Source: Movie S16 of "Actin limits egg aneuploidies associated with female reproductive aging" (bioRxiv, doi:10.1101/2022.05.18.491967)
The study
The authors ask what actin filaments and microtubule dynamics do to sister chromatids in mouse eggs when the cohesin that links the chromatids is reduced, as happens with reproductive age. They lower the cohesin subunit Rec8 in young eggs with TRIM-Away (injected Rec8 antibody plus TRIM21, which sends the target for degradation) and add cytoskeletal drugs.

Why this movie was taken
It is one condition of a four-way comparison (DMSO, Cytochalasin D, SiR-Tubulin, or both drugs). It shows a live metaphase II-arrested egg with partially degraded Rec8, treated with SiR-Tubulin (1 µM), a fluorescent docetaxel derivative used to stabilise microtubules; actin is not disrupted. Magenta: chromosomes (H2B-mRFP). Green: microtubules (SiR-Tubulin; labelled "Stable microtubules"). The grey signal and the magenta object at upper left are not explained. Single panel, confocal, 37 frames, 5 min apart, 0 to 180 min on the printed clock. Scale bar 10 µm.

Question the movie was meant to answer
How do the chromosomes behave over three hours, in arrangement and position relative to the spindle, when Rec8 is partly removed and microtubules are drug-stabilised?

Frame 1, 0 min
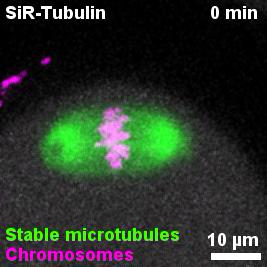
The egg is arrested in metaphase II, holding sister chromatids in pairs on a spindle until fertilisation. Rec8-cohesin at the centromeres normally resists the pull of kinetochore microtubules toward opposite poles. That resistance creates tension, which stabilises correct attachments, and anaphase begins only when separase cuts Rec8. Mouse eggs lack centrioles, so acentriolar microtubule-organising centres and motors focus the poles. Here TRIM-Away has removed part of the Rec8, mimicking the cohesin loss of ageing, so the remaining links may fail under spindle force without any anaphase signal. SiR-Tubulin, as a docetaxel derivative, should damp microtubule growth and shrinkage while actin stays intact, testing whether weakly joined chromatids need dynamic microtubules to separate or scatter.

At the start the egg still holds a metaphase arrangement. The bipolar spindle, about 30 µm long, lies roughly parallel to the nearby egg surface, and SiR-Tubulin is strongest toward both poles, where microtubules are probably densest. H2B-marked chromosomes form one compact, ragged plate at the equator, with one small projection toward a pole but no clearly detached chromatid. Cohesion therefore seems sufficient to hold the plate, although individual sister pairs are not resolved. The H2B-positive material outside the egg is possibly first polar body chromatin.

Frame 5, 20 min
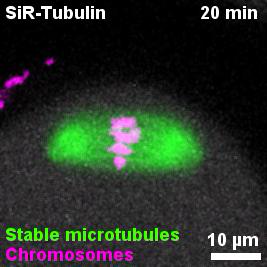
The egg stays in metaphase, and its remaining cohesion still holds most chromatids at the spindle equator, though the chromosomes keep shifting within the plate. A thin chromatin arm points toward one pole through 15 min, and at 10 min others also reach toward the opposite pole. By 20 min the long arm is no longer seen, and no chromatin has travelled to a pole. This looks like local tugging without sustained poleward movement. Kinetochore microtubules or motors probably still exert force, either because SiR-Tubulin does not block all force or because its effect is still building.

The plate has loosened into clumps, with gaps between chromosomes and one mass set apart at its deeper edge from 10 min. These clumps lie across the spindle rather than along it, so they are not evidence of sisters parting. The bipolar spindle keeps its length of about 30 µm, arguing against anaphase elongation. It looks slightly slimmer and tilted, so a change in the optical section could explain some of the gaps and the lost arm.

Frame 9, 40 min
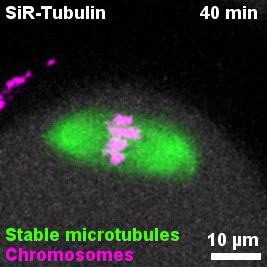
The egg remains arrested in metaphase II, with its chromosomes still gathered at the equator and the spindle turning as a unit. Between 20 and 40 min the spindle axis tilts by about 7°, and the plate ends tilted by a similar amount, as expected if kinetochore microtubules keep the two coupled. The presumed polar body chromatin barely moves, so rotation of the whole egg is an unlikely cause. Actin-dependent cortical or cytoplasmic forces could be turning the spindle, but actin is not visible here.

The gaps within the plate largely close by 25 min and partly reopen by 40 min, so the loosening noted earlier is reversible rather than progressive. A chromatin projection toward the deeper pole sharpens by 35 min, then becomes blunter, and no chromatid breaks away. The remaining cohesin probably still holds most pairs, while stabilised microtubules may limit sustained pulling. With sisters unresolved, some early separation within the plate cannot be excluded. Spindle length holds near 31 µm, again arguing against anaphase.

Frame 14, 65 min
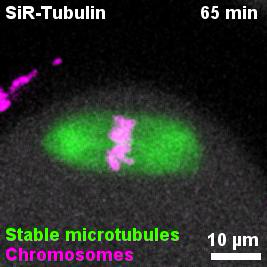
The egg stays in metaphase II arrest, and its chromosomes settle into a tighter equatorial plate instead of scattering. By 50 min the clumps and side projections of 40 min have merged into a narrower band, which stays nearly continuous and within about 0.5 µm of the spindle's middle. Roughly balanced poleward forces, carried by the remaining Rec8 links, would explain this, probably with stabilised kinetochore microtubules damping chromosome excursions. A short chromatin arm at the plate's deeper edge points toward one pole from 50 to 65 min. It remains attached, so it is not evidence of a freed chromatid.

The spindle swings back by about 5° and ends more nearly level, so the earlier tilt was not steady rotation in one direction. The presumed polar body chromatin slides about 1.3 µm along the egg surface, in the opposite sense to the spindle's turn, while the spindle centre and egg outline hardly move. The spindle is therefore turning within the egg. Spindle length stays near 31 µm, without anaphase-like elongation. SiR-Tubulin dims and spreads at one pole, where microtubules may be less tightly focused, although out-of-plane tilt could look the same.

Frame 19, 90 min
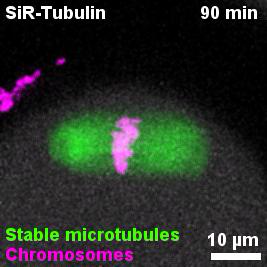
The egg stays in metaphase II arrest, but a small piece of chromatin leaves the plate briefly, the first apparent detachment in this movie. The arm at the plate's deeper edge lengthens by 70 min and appears as a separate H2B spot at 75 min. At 80 min the spot lies about 5 µm from the plate's midline, toward the pole where SiR-Tubulin is dimmer, having moved at roughly 0.4 µm/min. A faint tail points back to the plate, as if one end leads under poleward pull. The earlier arm was probably the start of this excursion. The spot could be a single chromatid freed where Rec8 is too sparse, an arm tip whose link lies out of focus, or an intact pair with unbalanced attachments; in normal mouse metaphase II eggs over 20% of attachments are merotelic or lateral [PMC6680117].

By 85 min the spot is gone, and an attached projection lies slightly nearer the egg surface, shrinking by 90 min. The piece may have returned to the equator, but a second, attached arm lay just above it at 75 min, so the projection may be that neighbour and the piece may simply have left the optical section. The other chromosomes remain in a narrow plate, and the spindle stays near 32 µm long, so this is not anaphase. The previously tapered pole becomes blunter, suggesting looser focusing or a slight tilt.

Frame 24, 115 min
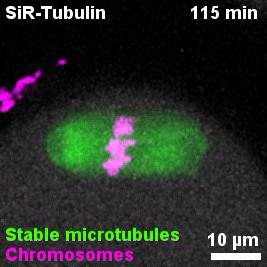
The egg stays in metaphase II arrest, and its chromosomes rearrange near the equator without scattering, but the plate begins to lose its central position. It slants progressively, to about 20° by 105–110 min, as its deeper edge moves roughly 1.6 µm toward the SiR-Tubulin-richer pole, then partly straightens. Its centre also shifts that way, from about 0.9 to 1.3 µm off the spindle's middle. The spindle axis barely turns, so unlike the earlier coupled rotation, the chromosomes move relative to the spindle. Unequal kinetochore forces could cause this, strongest at the deeper edge, with the remaining Rec8 still preventing wholesale separation, though sister pairs remain unresolved.

The continuous band of 105 min loosens into three linked clumps by 110 min, and by 115 min only a narrow bridge joins the one nearest the egg surface. These gaps again run across the spindle, so they suggest loosening between neighbouring chromosomes more than sisters parting. Short arms point poleward at 100 and 115 min, but no separate spot reappears. Spindle length stays near 32 µm, arguing against anaphase. The dimmer pole narrows somewhat from 90 min, whereas the brighter pole stays blunt.

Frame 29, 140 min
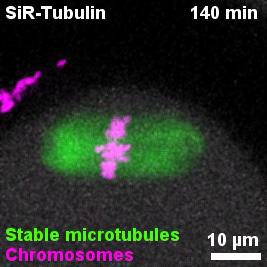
The egg stays in metaphase II arrest, with its chromosomes loosely grouped and no lasting escape toward a pole, but the group now sits off-centre. Its midpoint lies about 1.5 µm from the spindle's middle, roughly 14 µm from the SiR-Tubulin-richer pole and 17.5 µm from the other, and its deeper edge is displaced by nearly 3 µm. The spindle keeps its length near 32 µm, so the whole set appears to have shifted along it. Stronger pull or more attached microtubules on the richer side could explain this, though neither is measured here.

The bridge to the cluster nearest the egg surface thins from 115 to 125 min, opens into a clear gap at 130–135 min, and narrowly reforms by 140 min. The gap again runs across the spindle, so it reflects spacing between neighbours rather than sisters parting. The middle chromosomes send projections toward both poles by 140 min, giving a span of about 7 µm. Opposing pulls on weakly joined sisters could stretch chromatin this way, but so could arms of different chromosomes, and every projection remains attached. The slant persists to 135 min, then eases, and anaphase has not begun.

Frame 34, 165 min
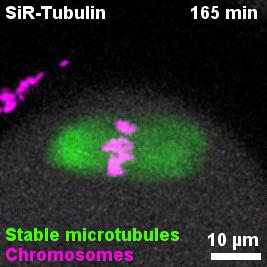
The egg stays in metaphase II arrest, and its chromosomes keep regrouping without a lasting excursion toward either pole. The set remains about 1.1–1.5 µm off the spindle's middle, nearer the SiR-Tubulin-richer pole, so the earlier shift is held rather than quickly corrected. The cluster nearest the egg surface rejoins its neighbours at 145 min, while the deepest clump is then only narrowly joined. The surface cluster narrows to a slim junction by 155–160 min and stands apart across a small gap at 165 min. This repeats the earlier separation and again runs across the spindle. It therefore points to weak, changeable contacts between neighbouring chromosomes, although chromatin leaving the optical section could also thin the junction.

Among the middle chromosomes, an arm reaches toward the pole richer in SiR-Tubulin at 155–160 min and blunts by 165 min without detaching. The chromatin's span along the axis stays near 7 µm, so opposing pulls are not visibly prising the plate apart. Remaining Rec8 and stabilised kinetochore microtubules probably both limit displacement, though this condition alone cannot separate them. Spindle length barely changes, again giving no sign of anaphase.

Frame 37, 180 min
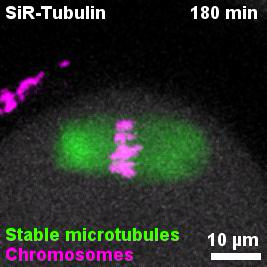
The egg ends the three hours still in metaphase II arrest, its chromosomes drawn into a straighter plate that is still off-centre. The cluster nearest the egg surface stays apart at 170 min, rejoins a continuous band by 175 min, and by 180 min the band has loosened into clumps stacked across the spindle. The slant has nearly gone because the deeper edge moves back while the surface edge moves toward the SiR-Tubulin-richer pole. The plate's centre therefore stays about 1.4 µm nearer that pole, so uneven forces across the plate may have eased without restoring it to the middle. One small clump now shows two lobes side by side along the spindle axis, possibly a pair of sisters under opposing pull, or simply two neighbours.

The spindle shifts nearly 1 µm with its plate while the presumed polar body chromatin stays put. Its length is about 30 µm, about 1 µm shorter than at 165 min, the opposite of anaphase elongation, and the SiR-Tubulin-rich pole looks blunter again.

Overall, chromosomes keep jostling, with one brief apparent detachment, but do not scatter. Residual Rec8 and stabilised microtubules could both contribute, and this condition alone cannot separate their roles or show what actin adds.

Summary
A metaphase II egg waits for fertilisation with sister chromatids joined by Rec8-cohesin and pulled toward opposite spindle poles; cohesion resisting that pull keeps chromosomes at the equator. In this egg, part of the Rec8 is gone, SiR-Tubulin should damp microtubule turnover, and actin is intact. The egg stayed in metaphase for all 180 min, its bipolar spindle about 30–32 µm long, with no anaphase elongation.

The compact plate of 0 min loosened into clumps by 20–40 min while the spindle tilted about 13° in total, then tightened by 50–65 min as the spindle levelled. One small H2B-positive piece appeared detached at 75–80 min and was no longer separate at 85 min. From about 90 min the plate drifted off-centre toward the SiR-Tubulin-richer pole, from 0.3 µm at 0 min to about 1.5 µm by 120–140 min, and stayed there. It slanted from about 100 to 160 min, and the cluster nearest the egg surface stood clearly apart at 130–135 and 165–170 min, rejoining each time. By 180 min the plate was straighter but clumped. The presumed polar body chromatin slid nearly 4 µm, mostly before 90 min; the egg outline shifted only about 1.5 µm, so part of the spindle's displacement is drift of the whole egg.

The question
With Rec8 partly removed and microtubules drug-stabilised, the chromosomes stay grouped for three hours in a plate that ends slightly nearer one pole, rearranging locally without scattering. The frames at 0, 40, 90, 140 and 180 min show the retained plate, and 75–80 min shows the one apparent, short-lived escape. Gaps opened mainly across the spindle, between neighbouring clumps.

In the companion DMSO egg, single pieces leave the plate repeatedly; with Cytochalasin D many scatter widely after about 130 min; with both drugs only a few leave. This fits restraint by stabilised microtubules. Sister chromatids are not resolved, however, each condition is one egg here, and remaining Rec8 is not measured. Residual Rec8 alone could suffice: in oocytes degraded at metaphase I, separation stayed low until REC8 fell below about 50% [PMC12618256].

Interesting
The poles become unequal while the plate moves toward the richer one. Peak SiR-Tubulin signal falls by about a quarter at one pole and over half at the other. Bleaching could dim both, and tilt or focus could dim one; inequality also grows in the egg given both drugs, so it is not unique to this egg. The plate's shift is fairly certain, because the half-spindle on the dim side lengthens, which fading would not produce. Whether unequal microtubules cause the shift is a guess. Volumetric imaging with pericentrin and kinetochore markers would test it.

The detached piece may return within about 10 min, or leave focus. A return would not prove it was an intact pair: in another DMSO-treated egg of this study, separated chromatids move out on both sides and realign by 180 min. I have low to moderate confidence. Faster three-dimensional tracking with labelled kinetochores would decide.

The chromosomes part reversibly from their neighbours, and the plate slants without matching spindle rotation. Contacts between chromosomes or unequal kinetochore forces may be changing. The movements are fairly certain, the mechanism speculative. Comparing normal-Rec8 eggs, with and without SiR-Tubulin, would show whether this needs cohesin loss.

